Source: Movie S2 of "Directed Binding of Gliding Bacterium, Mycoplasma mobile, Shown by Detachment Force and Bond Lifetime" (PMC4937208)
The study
The authors use optical tweezers to measure how strongly Mycoplasma mobile, a gliding bacterium with a protrusion at its front end, is held on glass coated with sialylated oligosaccharides (from horse serum), and compare pulling forward and backward along the gliding axis. Cells are biotinylated and starved so that they do not glide.

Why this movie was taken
It is an example of a backward-pull measurement. An avidin-coated polystyrene bead, 1.5 µm in diameter (large dark ring with white centre), is held in the optical trap. The microscope stage is moved to bring bead and cell into contact, then moved at 160 nm per second. The small elongated object is presumably the cell. The strain is not stated for this movie; the force measurements used the gliding mutant gli521 (S859R). Single transmitted-light panel, no fluorescent marker. Real time; the printed clock appears to read minutes:seconds:hundredths, from 00:00:00 to about 00:28:44. No scale bar; the bead gives the scale.

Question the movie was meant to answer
How do the bead and the cell behave, in position and shape, as the stage is moved?

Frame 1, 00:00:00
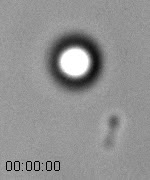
The bacterium here, *Mycoplasma mobile*, has no cell wall and normally glides with its tapered protrusion leading. Other work shows that hundreds of leg-like Gli349 proteins at the neck of this protrusion bind sialylated oligosaccharides on the surface. Gli521 is thought to pass ATP-driven force to these legs, so that they repeatedly catch, pull and release the sugars. Starvation removes the energy supply, so the cell should stay put while its legs can still hold on. The experiment asks how firmly that passive hold resists a pull toward the rear. Avidin on the bead should grip biotin on the cell surface, so that stage motion loads the leg–sugar bonds against the trap.

At this moment the system is unloaded. The round, symmetrical bead sits in the trap with clear medium between it and the cell, so no bond links them yet. The cell is elongated, with a compact, denser lobe nearest the bead joined by a narrower, fainter region to a weaker lobe at the far end. Its length, roughly a micrometre judged against the bead, fits *M. mobile*. The denser lobe may be the cell body and the fainter end the protrusion, but this image alone cannot settle polarity or show whether the legs are bound.

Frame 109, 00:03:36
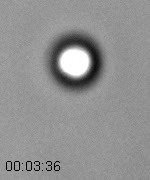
The starved cell is carried to the trapped bead by the stage and brought beneath or against it, so this is the coupling step and not yet the pull. The cell approaches alongside the bead, slows, then shifts sideways until it merges with the bead's rim and is hidden. Until then it keeps its length and tilt, as expected if its legs hold it to the moving glass without gliding. The clock's last field rolls over at 60, so these are about 3.6 s; the initial approach, roughly 1 µm/s or more, is much faster than the 160 nm/s measurement ramp.

Avidin can now probably reach biotin on the cell surface. The bead's bright centre turns slightly lopsided, consistent with the cell lying in its light path, yet the bead has barely left its trapped position. Little lateral load is therefore evident, and a bond remains unproven until the stage pulls.

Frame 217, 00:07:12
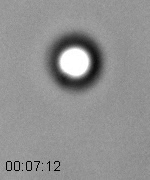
The starved cell first rests against the trapped bead, and its front end then begins to slide outward beneath the rim. For about 2.7 s the shadow of the cell's far lobe stays fixed inside the bead's dark ring, although a steady 160 nm/s ramp would have carried the glass more than 0.4 µm. The stage was therefore probably paused. At about 00:06:12 the ring broadens and darkens within a frame or two and the bright centre, slightly widened since contact, partly recovers. This suggests a change in bead height, perhaps because the bead had been pressed on the cell and is now relieved, though a focus change would look similar. From then on the lobe's shadow creeps outward, by roughly 0.1 µm by 00:07:12, so the stage has probably started to move.

The bead keeps its sideways position to within about 10 nm, so the leg–sugar bonds still carry little sideways load. The pause probably served to let avidin capture more biotin. That bond is nearly irreversible on this timescale, so each link should strengthen the handle on the cell, making it likelier that the leg attachments yield first. Neither bonding nor leg attachment can be seen directly.

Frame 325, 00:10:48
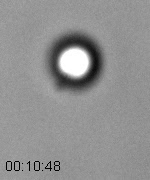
The front of the starved cell continues out from beneath the trapped bead and clears the rim, as expected once the pulling ramp has begun. The lobe that was already creeping outward inside the dark ring reaches its edge at about 00:08:24, and by 00:10:48 it projects roughly 0.1–0.2 µm beyond it. The direction stays constant and the advance is slow, about 50 nm/s, far gentler than the approach and only about a third of the 160 nm/s set for the stage. Because starved cells do not glide, the moving glass is the likelier driver, carrying the leg-bound end with it. In a backward pull that end should be the front protrusion, which fits the weaker, narrower lobe of the resting cell being the part that emerges, with the denser lobe left under the bead.

The bead itself has not measurably left the trap centre, so the legs still bear little load. Probably slack in the avidin–biotin link is being taken up, the bead is rolling, or the cell is turning on its attachment. Slippage of an unlinked cell also remains possible; displacement of the bead would argue against it.

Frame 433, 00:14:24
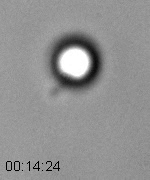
The starved cell is being drawn steadily out from behind the bead, and the exposed part is thin, as expected for the *M. mobile* protrusion, a stretched neck, or both. Over about 3.6 s the blunt point becomes a faint, narrow strand, its tip moving outward another 0.2–0.3 µm along one line while its base stays at the bead. This fits a front end held to the glass by its legs and a rear held by avidin–biotin, with the wall-less cell straightening or stretching between them.

The tip advances at only about 60–80 nm/s, roughly half the stage speed. Some legs may be slipping or rebinding to fresh sugars, though the bead-based scale and blurred tip make this comparison rough. The bead has not measurably left its trapped position, so sideways load still looks small; its more notched bright centre probably reflects the cell shifting beneath it. An unlinked cell sliding free is therefore not excluded.

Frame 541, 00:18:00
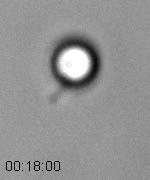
The starved cell continues to pay out from the bead, and the link between them is probably coming under tension. Over about 3.6 s the exposed strand lengthens by roughly 0.1–0.2 µm and now shows a denser knob at its far end on a thinner neck. The resting cell already had a weak lobe beyond a narrow neck before contact, so this is probably its normal front emerging, held by its legs to the moving glass. Drawing-out of the wall-less cell need not be assumed. The strand also swings by a few degrees, as a tether might when it aligns with the pull.

The bead's dark ring gradually narrows and sharpens, its bright centre broadens and loses its notch, and a faint inner spot appears. These changes suggest a shift in height or rolling, perhaps because the angled tether is drawing the bead toward the glass; an optical trap is usually weakest along its axis. The bead has also begun to edge along the pull direction, by about 30 nm in all, so passive sliding is less likely but not excluded.

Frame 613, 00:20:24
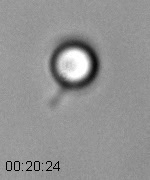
The tether between cell and trap now appears to carry sideways load. Over about 2.4 s the bead shifts gradually toward the exposed strand, by roughly another 30–50 nm, while the strand's tip moves about 0.15 µm farther out. This small but directional displacement is what a trap shows when something pulls on its bead. It strengthens the case for an avidin–biotin link at one end and leg–sugar bonds at the other, and weakens the free-sliding alternative.

The tip still outruns the bead, so the strand lengthens by nearly 0.1 µm. The wall-less cell body or neck is probably stretching, or more of the cell is peeling from beneath the bead, so only part of the stage motion becomes trap force. The tip's pace, about 65 nm/s, is below the set 160 nm/s but has hardly changed from the nearly unloaded phase. Slip that grows with load should have slowed it, so leg slippage is possible but not required; the glass itself may be moving more slowly than its setting. The growing inner spot suggests the bead continues to change height or roll. No detachment occurs.

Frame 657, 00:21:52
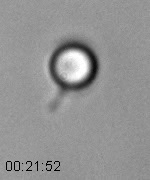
The load on the legs is still rising, and they hold. Over about 1.5 s the bead creeps roughly another 40 nm from its trapped position, toward the side where the strand emerges. This displacement adds to the earlier one without falling back, and seems somewhat faster. A trap's restoring force grows with small displacements, so the leg–sugar bonds should now be sharing more force, which further weakens the free-sliding reading.

The strand's knobbed tip advances about 0.1 µm, so the cell still lengthens or peels from beneath the bead, but the bead now follows by a larger share of that motion. The slack is probably nearly used up and the wall-less cell is resisting more stiffly. The strand also turns slightly, probably aligning with the stage's pull. The tip still covers less than the expected 0.23 µm of stage travel, so partial slipping and rebinding of legs remain possible. The bead's inner spot spreads, suggesting continued tilting or height change. Neither attachment visibly breaks.

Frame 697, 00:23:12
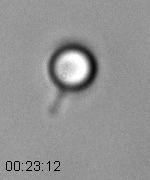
The legs at the cell's front keep holding as the trap pulls back harder on them. Over about 1.3 s the bead moves roughly another 50–60 nm toward the strand, its largest shift yet for such an interval. A speck fixed in the optics stays still as the bead passes it, confirming true displacement. The bead is now probably close to 0.2 µm from where it began, so the leg–sugar bonds must bear the most force so far, although without the trap stiffness it cannot be given in piconewtons.

The strand's knobbed tip advances only about 0.1 µm, so more than half of its motion now reaches the bead and the cell lengthens little. The slack is therefore largely used up, and the stretched wall-less cell probably acts as a taut tether. The strand becomes straighter and swings toward the direction of tip travel, as a loaded tether should. The tip still lags the expected 0.21 µm of stage travel, but its pace of about 70 nm/s has not fallen as the load rose, so there is no sign of growing slip and no sudden release.

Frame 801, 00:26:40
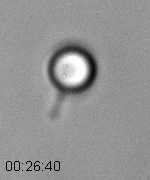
The bacterium and trap reach a plateau, with the legs still holding under what is probably the highest load so far. Over about 3.5 s the bead gains only another 50–60 nm toward the strand, and it does so in stages. It advances through roughly the first second while the tip moves with it, then both stop. Around 00:25:00 the bead sags back by about 10–15 nm, and by 00:26:16 it has been drawn out again by about 25 nm, with the tip edging forward too. The cell lengthens very little.

A stretching cell cannot explain the stall, because the tip itself should ride with the glass, which would travel about 0.55 µm at the set speed. Either the stage has slowed or paused, or some legs now slip and rebind sugars about as fast as the glass passes. The small sag and regain would suit a few bonds being lost and replaced on glass that still moves, because a passive cell on fixed glass should not pull the bead out again. With no landmark on the glass, stage drift or an uneven ramp cannot be excluded. Passive slip would act like molecular friction, needing no ATP.

The bead stays displaced by about 0.25 µm in total, rather than springing back, so neither leg–sugar nor avidin–biotin attachment has failed outright. In a similar bead assay on another mycoplasma the trap is linear to about 0.2 µm (PMC8498583), so force may no longer follow distance exactly here.

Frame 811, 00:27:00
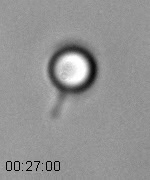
The legs and the avidin–biotin link go on holding, with no visible change in the load they bear. Over about 0.3 s the bead stays at its displaced position, and the strand's knobbed tip shifts by no more than the flicker between frames, so the cell neither lengthens measurably nor lets go. If either attachment had failed outright, the trap should have pulled the bead back within a small fraction of this time.

The stage would cover only about 50 nm in this interval at the set speed, so this short stall adds little to the choice between a stopped stage and legs slipping and rebinding. It does show that the starved cell, probably without fresh ATP-driven pulling, can sustain the load passively, presumably because many leg–sugar bonds share it and single losses go unnoticed.

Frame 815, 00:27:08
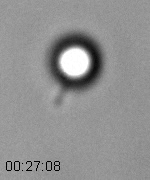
The legs at the cell's front let go of the glass: the load exceeds what the leg–sugar bonds can hold, and the trap snaps bead and cell back together. The release takes at least two steps. The bead first yields by about 55 nm, roughly a quarter of its displacement, with the tip moving back too, and then recoils in a single jump within the next ~0.07 s. The recoil is about 0.25 µm in all and returns the bead to within about 10 nm of its unloaded place.

The knobbed tip travels with the bead, by about 0.3 µm, and remains joined to it. Had avidin–biotin broken, the bead would have returned alone. The glass side therefore failed. The early partial yield followed by the jump suggests a cascade, where each lost bond adds load to the rest, though individual legs are unresolved. In the authors' separate bond-lifetime recording (Movie S4) the bead likewise comes back in several steps with the cell still attached.

The tip moves farther than the bead, so the cell shortens by roughly 0.1 µm, probably elastic recoil of the stretched wall-less cell, although tilting could contribute. The bead's ring and centre regain their unloaded look, so their slow change during the pull depended on the tether; a downward pull or a tilt is a likely cause.

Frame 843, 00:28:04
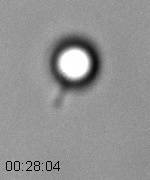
The freed cell stays on the bead and may be catching the glass again with some of its legs. Over about 0.9 s, bead and knobbed tip drift back together by roughly 30–60 nm along the pull direction, mostly in the first half second, with no measurable change in cell length. The avidin–biotin link has therefore outlasted the release, supporting failure at the glass side.

A trapped bead relaxes in milliseconds, so this slow drift is not leftover recoil. The bead's ring also narrows again and a slight notch returns on the strand side, resembling the earlier loading phase. Probably a few legs have rebound sugars on glass that is still moving, which would weaken the idea that the stage had stopped at the plateau. The displacement is far below that before release and under the expected 0.15 µm of stage travel, so any renewed hold is weak or slipping. Simple settling of bead and cell in height, or drift, could also explain it.

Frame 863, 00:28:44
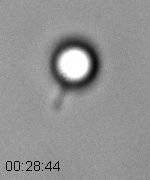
The cell, still tethered to the bead after its release, probably continues to rebuild a weak hold on the glass. Over about 0.7 s the bead creeps perhaps another 20–30 nm along the pull direction and the knobbed tip roughly 50 nm, so the exposed strand lengthens very slightly, near the limit of what can be resolved. The bright centre of the bead also spreads and its notch on the strand side deepens, repeating the optical changes of the first loading.

A tip that leads the bead fits a few legs rebinding sugars and pulling on the soft cell again, which modestly favours rebinding over simple drift and a stage that is still moving. The tip covers only about half of the expected 0.11 µm of stage travel, so any hold is partial or slipping. Settling in height or tilting could still mimic it. The avidin–biotin link has survived to the end, leaving the legs as the attachment that failed under load.

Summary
*Mycoplasma mobile* holds sialylated sugars through many leg-like Gli349 proteins near its front. Here a starved, wall-less cell is linked to a trapped bead, so bead displacement reports load on that hold. The stage brings the free cell under the bead (00:00:00–00:03:36, about 3.6 s), where it rests until about 00:06:12. Its front end then slides outward beneath the rim, emerges at about 00:08:24 and lengthens as a narrow strand, presumably moving with the glass, while the bead barely moves. The bead begins to follow at about 00:16–00:18, first slowly, then faster once the slack is used up (00:23:12), and levels off about 0.25 µm from its start by 00:26:40–00:27:00, with a small sag and regain on the way. Just before 00:27:08 it yields slightly, then bead and cell spring back together. The cell stays on the bead, so the glass-side hold, probably the leg–sugar bonds, failed while the avidin–biotin link survived. Bead and cell then drift slightly in the pull direction until 00:28:44.

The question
As the stage moves, the cell first emerges from behind the bead as a narrow, knobbed strand (00:10:48, 00:21:52); the knob and neck match the weaker end of the resting cell. The bead is then dragged toward the strand (00:21:52, 00:27:00) and recoils abruptly by about 0.25 µm at 00:27:08, to its unloaded position. The strand lengthens and straightens under load, shortens by about 0.1 µm on release and stays attached (00:28:44). The bead looks round throughout, although its ring narrows during pulling. The movie answers clearly for position and partly for shape, because the bead hides much of the cell, leaving stretching hard to separate from emergence. Force in piconewtons and the forward–backward comparison cannot be judged from it, and polarity is only suggested by cell shape.

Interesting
1. The hold levels off before failing (00:23:12–00:27:00). Until then the tip advances at a fairly steady 50–85 nm/s despite rising load, which argues against growing slip; at the plateau it stalls and the bead sags and is drawn out again. Some legs may then slip and rebind without ATP, like molecular friction. Confidence is low, because the stage may have paused. Tracking a bead fixed to the glass would decide, and varying pull speed or adding free sialyllactose would test rebinding.

2. Bead and tip drift back along the pull direction after release (00:27:08–00:28:44), the tip slightly ahead by the end and at a pace near that of the first loading. A few legs may re-catch sugars, letting a detached cell re-anchor. Confidence is low to moderate, because drift or settling could mimic it. Repeating on sugar-free glass, or with Gli349 blocked by antibody, should abolish it.

3. The cell takes up much of the early stage motion and shortens on release. The bead's ring narrows during loading, reverts fully at release and then starts to narrow again. The soft cell may act as a spring that spreads load among legs, pulling partly downward. Confidence is moderate for elasticity, lower for the downward pull. A fluorescent membrane label and three-dimensional bead tracking would separate stretching, peeling and tilting.

